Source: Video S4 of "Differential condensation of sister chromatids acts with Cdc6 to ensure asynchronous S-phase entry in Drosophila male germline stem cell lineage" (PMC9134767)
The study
The authors image tagged histones in adult Drosophila testes, comparing germline stem cells, which divide asymmetrically, with spermatogonial cells, their transit-amplifying descendants, to ask how histones and chromatin are passed to daughter cells.

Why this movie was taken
It follows total histone H4 in one live spermatogonial cell, as the counterpart to a stem cell movie. The H4 transgene is fluorescently tagged (eGFP or mCherry; the text is not consistent) and driven in early germ cells by nanos-Gal4, without drug or cell-cycle arrest. Spinning disc confocal, 63x, 29°C; single panel, greyscale, brighter meaning more tagged H4. The orange dashed line appears to outline the cell; yellow dashed circles in the last frame probably mark the two chromatin sets. Six frames; printed clock from -20 to 05, presumably minutes. Orange scale bar probably 5 µm, as in the matching figure.

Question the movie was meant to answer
How is H4 distributed over time as this cell divides, and how do its amounts in the two daughter sets compare?

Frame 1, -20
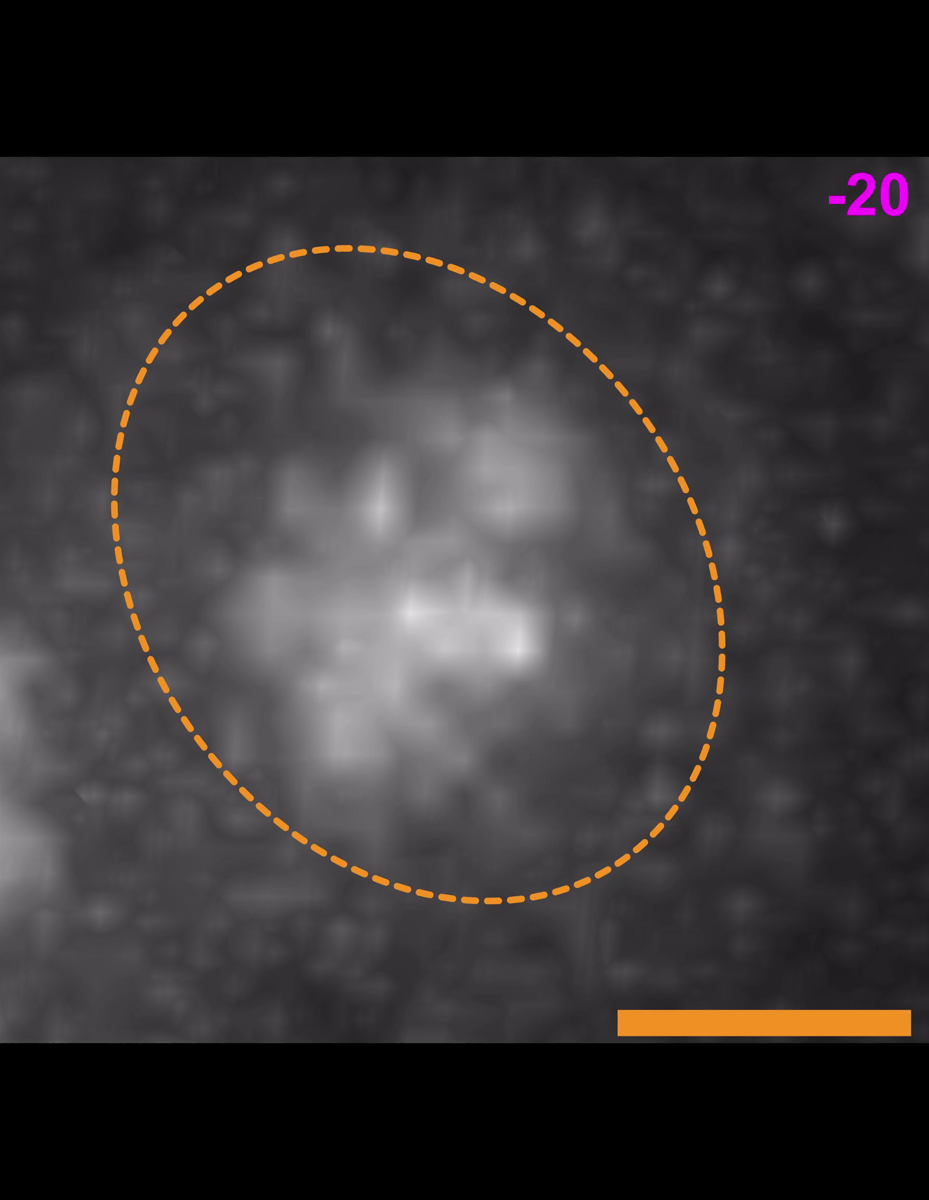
This spermatogonial cell is probably in late G2 or early prophase, gathering replicated chromatin into separate masses before division. Tagged H4 lies in several uneven clumps in the middle of the cell, with darker gaps between them and a dim surrounding cytoplasm. It forms neither a compact metaphase plate nor two separated sets. The clumps may be chromosome territories, since the fly's few large chromosomes tend to occupy distinct regions; the brightest, bar-like one could be denser heterochromatin or several regions overlapping in depth. Nothing here marks the nuclear envelope, so whether it is intact cannot be judged.

Spermatogonia descend from the germline stem cell's differentiating daughter and amplify through synchronous divisions with incomplete cytokinesis, leaving sister cells joined within a cyst enclosed by somatic cells. H4 pairs with H3 in the nucleosome core, so incorporated H4 follows the DNA. During S phase, old and newly made H4 are both placed on the sister chromatids, which the spindle later pulls apart. The reporter shows total tagged H4, old and new together, and so tests whether the two daughter chromatin sets inherit similar amounts in a division that, unlike the stem cell's, is expected to be symmetric. At this stage the sisters' shares cannot be told apart.

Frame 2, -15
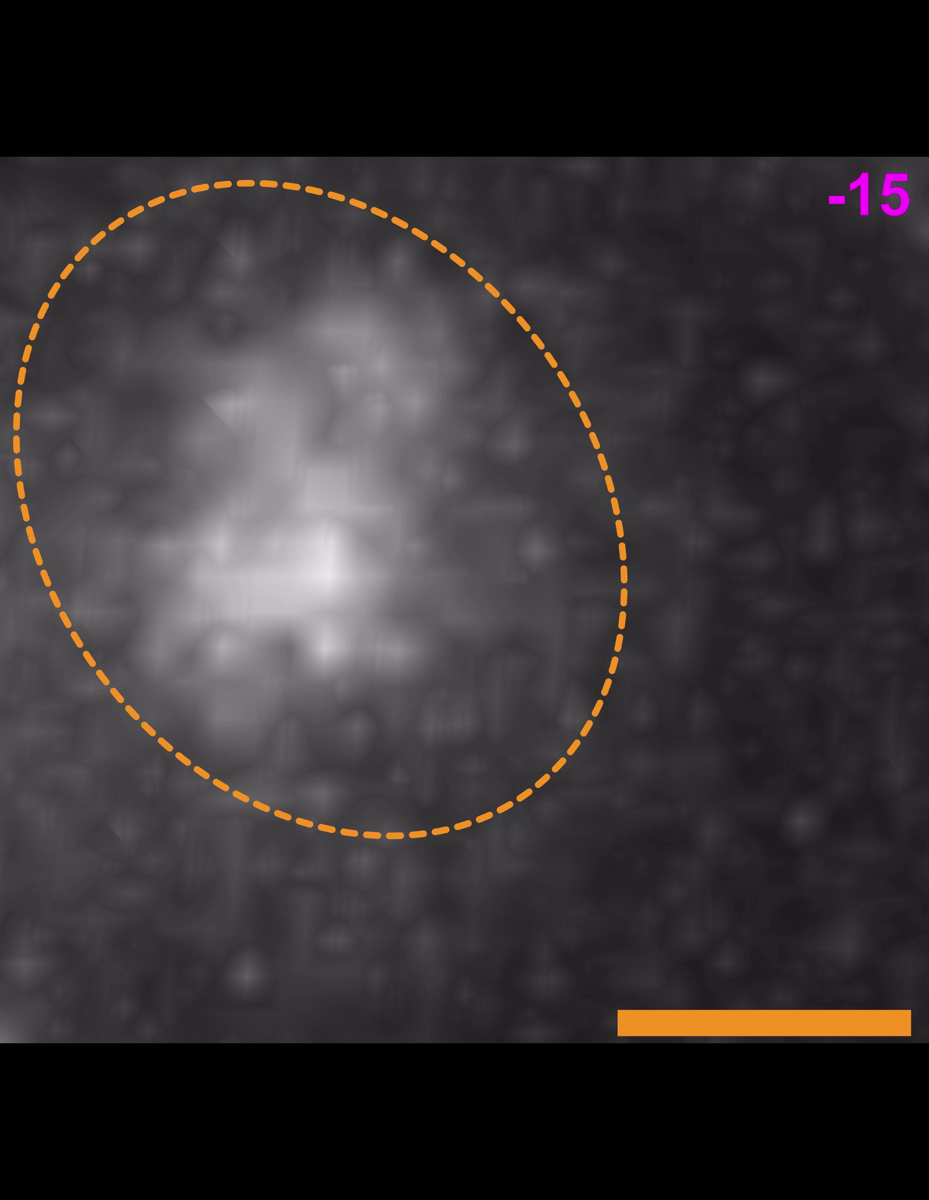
The spermatogonial cell is probably moving further into prophase, drawing its chromatin together without yet aligning it. The H4 masses that were separated by dark gaps at -20 now form a more continuous, somewhat narrower irregular body, with its densest part on one side and smaller lobes around it. There is still no metaphase plate and no split into two sets.

In dividing cells generally, Cdk1-cyclin B activates condensins, which compact chromatin loops and pack the nucleosomes closer together. That could concentrate H4 locally without any new H4 being added, so the bright core need not mean more histone. Early chromosome gathering by spindle microtubules is another possibility, but neither spindle nor kinetochores are labelled. Nuclear rotation or a change in focal depth could also make separate territories overlap, and the cell has shifted in the field, so two frames cannot establish compaction. The uneven H4 says nothing yet about inheritance, because sister chromatids remain unresolved.

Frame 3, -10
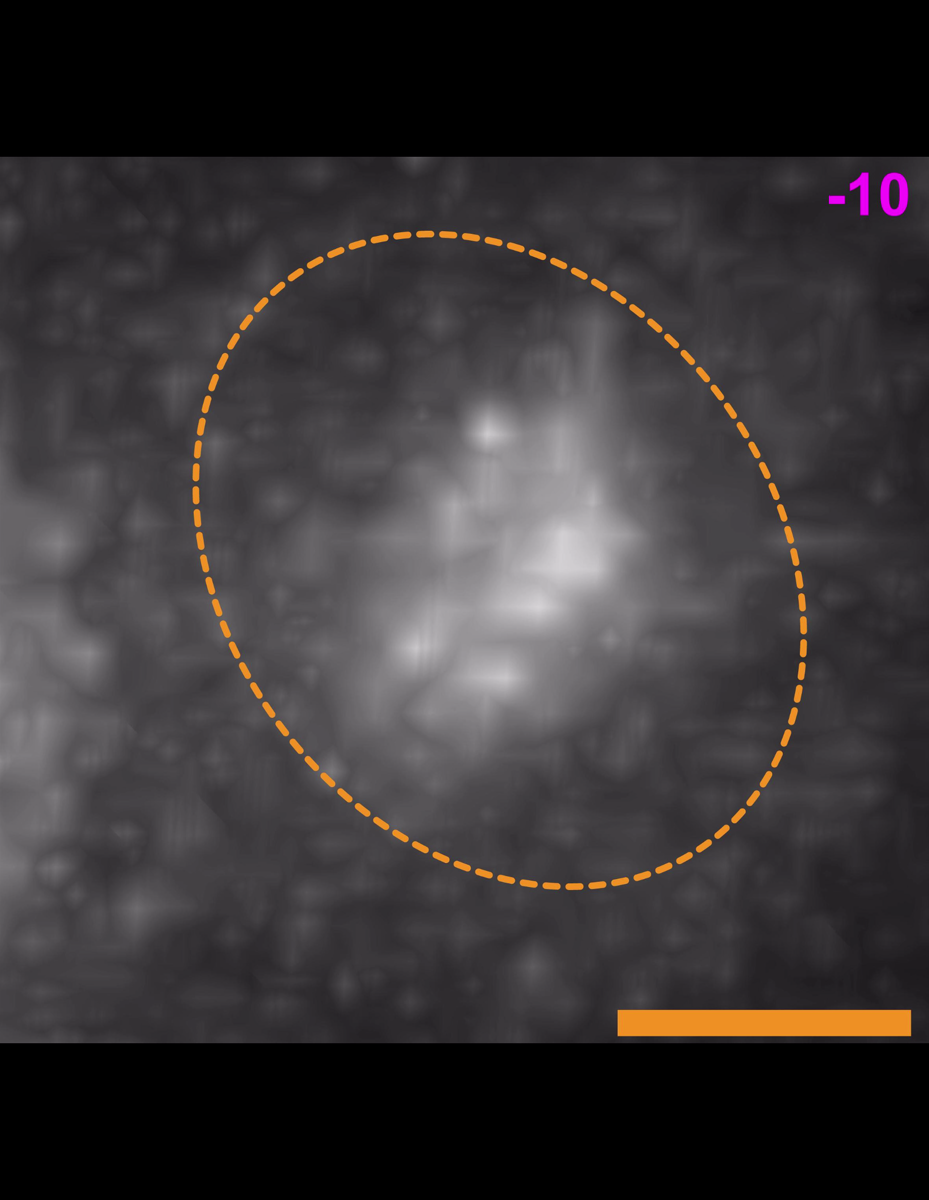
The spermatogonial cell is still in prophase or perhaps entering prometaphase, its chromosomes condensing but not yet aligned. The single dense H4 core at -15 has given way to about four smaller bright foci within an oblique, elongated body, with one more focus at its edge. This weakens my earlier reading of steady gathering into one mass: that core was probably partly overlapping chromatin, now turned or sampled at another depth.

The foci could be individual condensed chromosomes or arms, or pericentromeric heterochromatin, whose nucleosomes are densely packed. If the envelope has opened, microtubules may be capturing kinetochores and shuffling chromosomes, but neither is labelled. The elongation, about 5.6 by 3.3 µm if the bar is 5 µm, is too broad and lumpy to call a metaphase plate, and the foci are not daughter sets.

The neighbouring chromatin that lay at the edge of view at -20 has come back into view beside the cell as the tissue shifts. Because nanos-Gal4 drives in early germ cells, this is probably another germ cell, possibly a cyst mate, but its cycle stage is unreadable.

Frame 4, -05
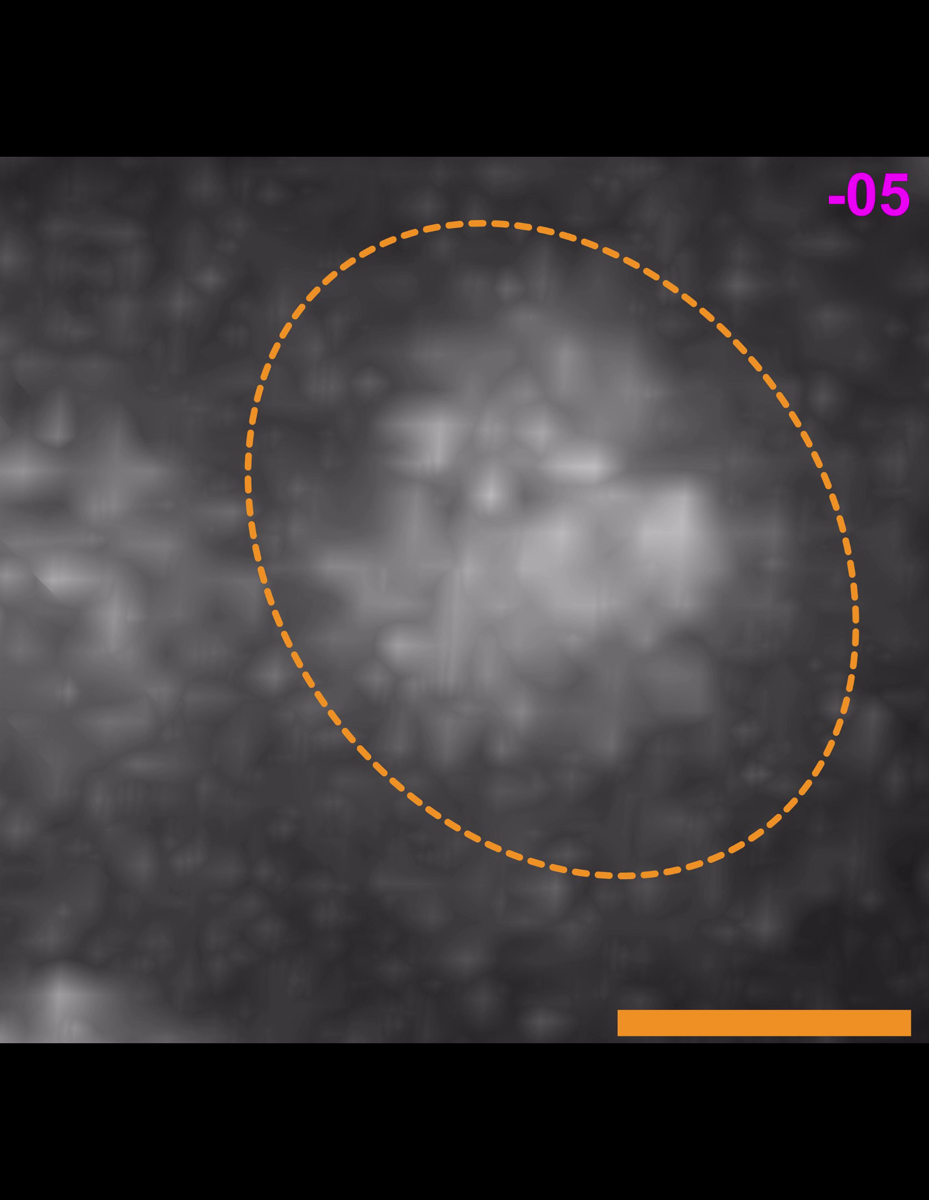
The spermatogonial cell still holds its chromosomes in one group and has not begun separating sisters; it is probably in prometaphase, though late prophase remains possible. Instead of narrowing into a plate, the tagged H4 now forms a broader, more even mass, about 30 µm² against 21 µm² at -10 if the bar is 5 µm, with its densest part to one side and several smaller foci along its edge.

Chromosomes might be spreading as microtubules capture kinetochores and pull them in different directions before alignment; the oblique body at -10 would then not have been an early plate. Alternatively, that body was a forming plate seen nearly edge-on and has since tilted toward the viewer, which would also give a broad patch, and a change in focal depth could do the same. The weaker peak brightness does not mean H4 loss: the H4 signal summed over the cell is almost unchanged since -10, so the same histones seem to be spread over a larger area.

The neighbouring chromatin now also looks clumpier. That would fit a cyst mate condensing in synchrony, but it has also shifted further into view, so this remains a guess.

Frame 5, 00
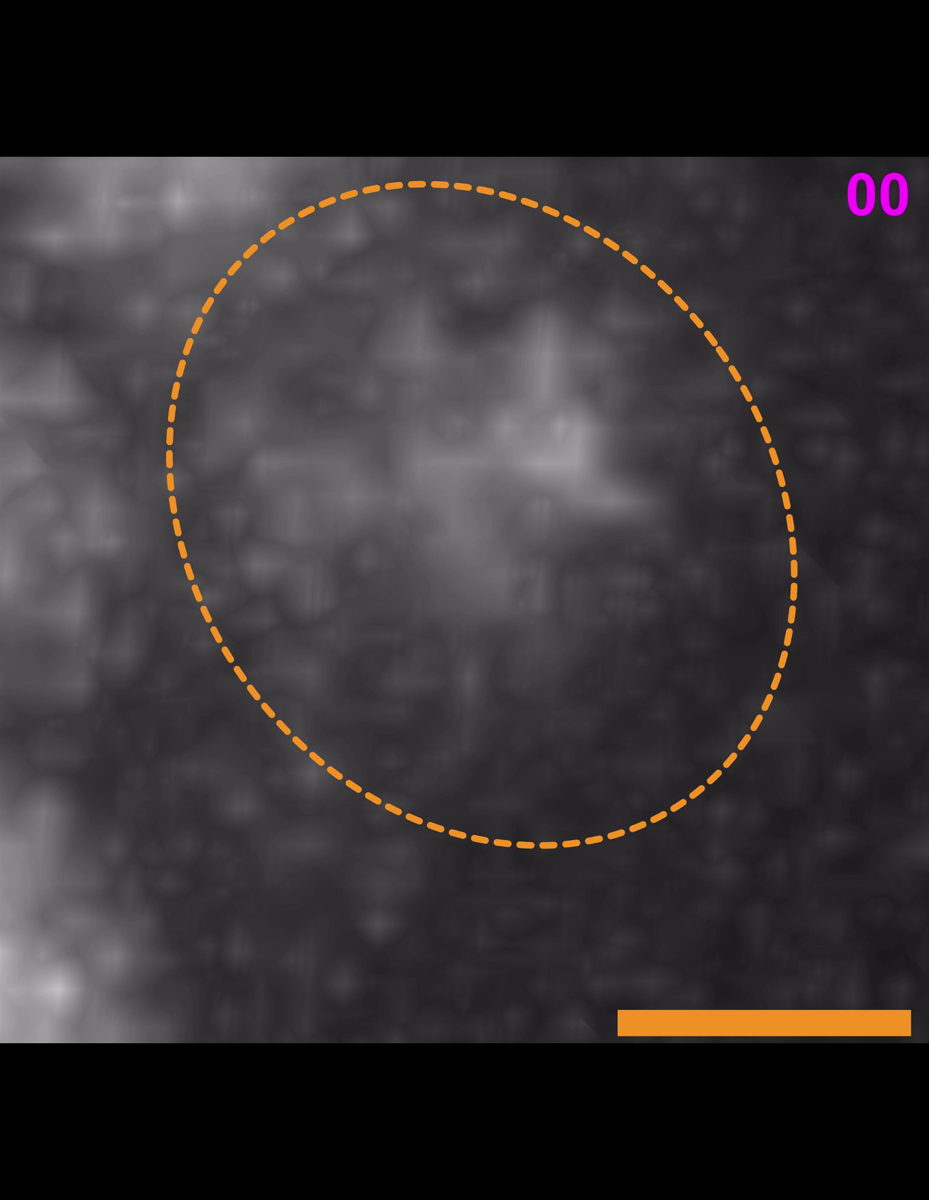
The spermatogonial cell still has its sister chromatids in one undivided chromatin group, probably close to metaphase. Only a small, irregular bright core stands out from the broad H4 mass at -05, but a dimmer lobe trails beside it, and judged against its own peak the whole group still spans about 7 by 5 µm, if the bar is 5 µm. The far half of the cell is nearly empty of H4. The core carries short projections, perhaps chromosome arms extending from a cluster held by microtubules at the kinetochores. Congression normally follows prometaphase and may be under way, but I cannot see a clean plate. Clock zero may be the authors' mark for metaphase or anaphase onset.

The H4 is also dimmer, with the summed signal about 15% below -05, although compaction alone should concentrate it. Bleaching is an incomplete explanation, because chromatin in neighbouring cells is brighter and more of it is in view. The tissue has probably shifted, leaving part of this cell's chromatin out of focus, so much of the shrinkage is probably apparent. Unincorporated H4 could also disperse once the nuclear envelope opens, as newly made H3 does in a companion stem cell movie from this study, but the cytoplasm here does not clearly brighten. Neither H4 loss nor unequal inheritance can be inferred.

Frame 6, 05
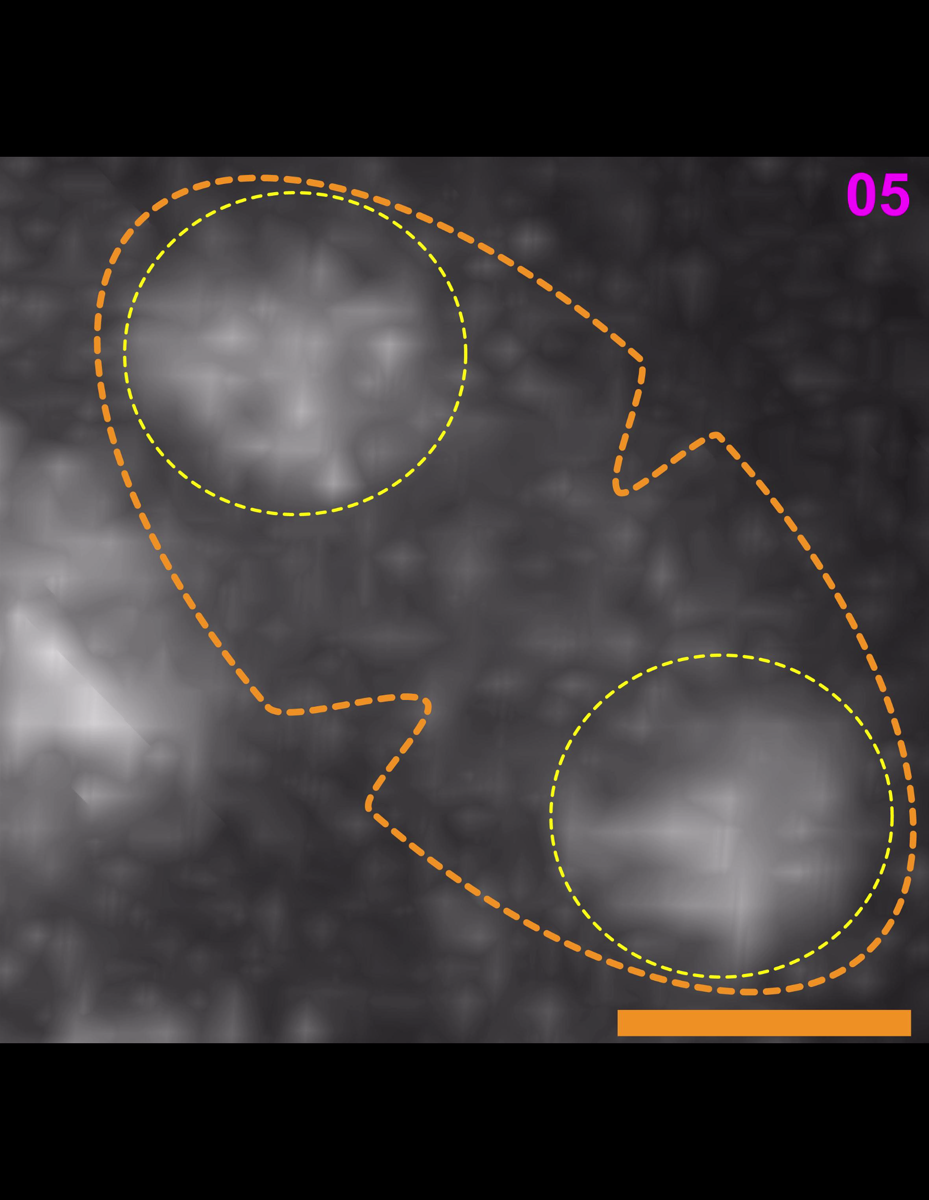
The spermatogonial cell has separated its sister chromatids and is now probably in telophase, with two daughter chromatin sets at opposite ends. Anaphase fell unseen between frames: the single H4 group at 00 has become two sets about 11 µm apart, centre to centre, if the bar is 5 µm, with only faint H4 between them. This supports clock zero as metaphase or anaphase onset; in the study's other movies, too, 00 precedes the split.

Both sets are broad, roughly 4.5 µm across, and lumpy rather than compact, so the chromosomes are probably decondensing as nuclei re-form. Soluble H4 returning to the nuclei might add to their signal. The pinched cell outline is a drawn symbol, with the same shape reused in another movie of the study, so it does not show a furrow. In spermatogonia generally, cytokinesis stops short and the contractile ring becomes a ring canal (PMC3592921).

The daughters hold similar H4: areas of about 18 and 16 µm², and signals summed in this view that differ by no more than about a fifth, with the direction depending on the background chosen. The matching stem cell H4 movie shows an obvious difference, roughly 1.5- to 2-fold. Near equality is expected if sister chromatids carry similar total H4 in a symmetric division. One view is not a whole-nucleus total, and total H4 could hide unequal old and new shares. The stronger signal here also suggests that the dim group at 00 was partly out of focus.

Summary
Histone H4, packed into nucleosomes with H3, travels with the DNA, so the tag follows a spermatogonial cell's chromosomes as its spindle divides them. At -20 the cell probably was in late G2 or early prophase, with H4 in separate clumps. From -15 to -05 its chromatin was rearranged into a denser core, several foci and then a broader mass, consistent with prophase and prometaphase, although tissue movement and focal depth contribute; the summed H4 signal stayed within about 10%. At 00 the group was dimmer, with only a small bright core, probably near metaphase but without a clear plate; much of that apparent shrinkage is dimming, probably from focus. By 05 the cell had separated its sister chromatids into two sets about 11 µm apart, if the bar is 5 µm; anaphase itself was not captured. Both sets were broad, suggesting telophase decondensation. The pinched outline is a drawn symbol and does not show a furrow. In spermatogonia generally, such divisions end with incomplete cytokinesis, keeping sisters connected by ring canals while the cyst amplifies (PMC3592921).

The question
The movie answers this partly. From -20 to 00, H4 stays in one chromatin group that changes shape, and the sisters' shares cannot be distinguished. Only the frame at 05 shows two sets. There their H4 areas are about 18 and 16 µm² and their summed signals differ by no more than about a fifth, in a direction that depends on the background chosen, whereas the study's stem cell H4 movie shows an obvious 1.5- to 2-fold difference. This fits roughly equal inheritance of total H4, as expected in a symmetric division. The same group reports 30–40% more nucleosomes on the stem cell side in germline stem cells and no such asymmetry in spermatogonia, using signals summed through whole stacks (PMC9640340). A modest difference could be missed here: the view is noisy, apparently from one depth, with an uneven background. One cell cannot establish a rule, and total H4 cannot show how old and new histones were divided.

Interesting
1. The daughter chromatin sets are already broad and lumpy at 05, within five minutes of one undivided group. The cell may decondense chromosomes quickly after anaphase, soluble H4 may be returning to re-forming nuclei, or the sets may be tilted or blurred. Moderately sure of the appearance, less of the cause. Imaging every 30 seconds with lamin and H4 markers would test it.

2. Neighbouring germline chromatin at 05 remains bright, with no paired daughter sets recognisable. Cyst mates normally divide together, so this could be another cyst, a slightly delayed mate or a pair lying out of view. Low confidence. Fusome or ring-canal markers with whole-cyst stacks would identify mates and measure their timing.

3. A faint H4 haze lies outside the chromatin in every frame, slightly above the surroundings, including between the daughter sets at 05. It could be soluble, chaperone-bound H4, perhaps raised by nanos-Gal4 expression, or out-of-focus light and background. A companion stem cell movie shows newly made H3 filling the dividing cell and later gathering in the daughter nuclei, so a soluble pool is plausible, but no clear burst is seen here. Low confidence. Photobleaching recovery, untagged controls and an endogenously tagged H4 would separate these.

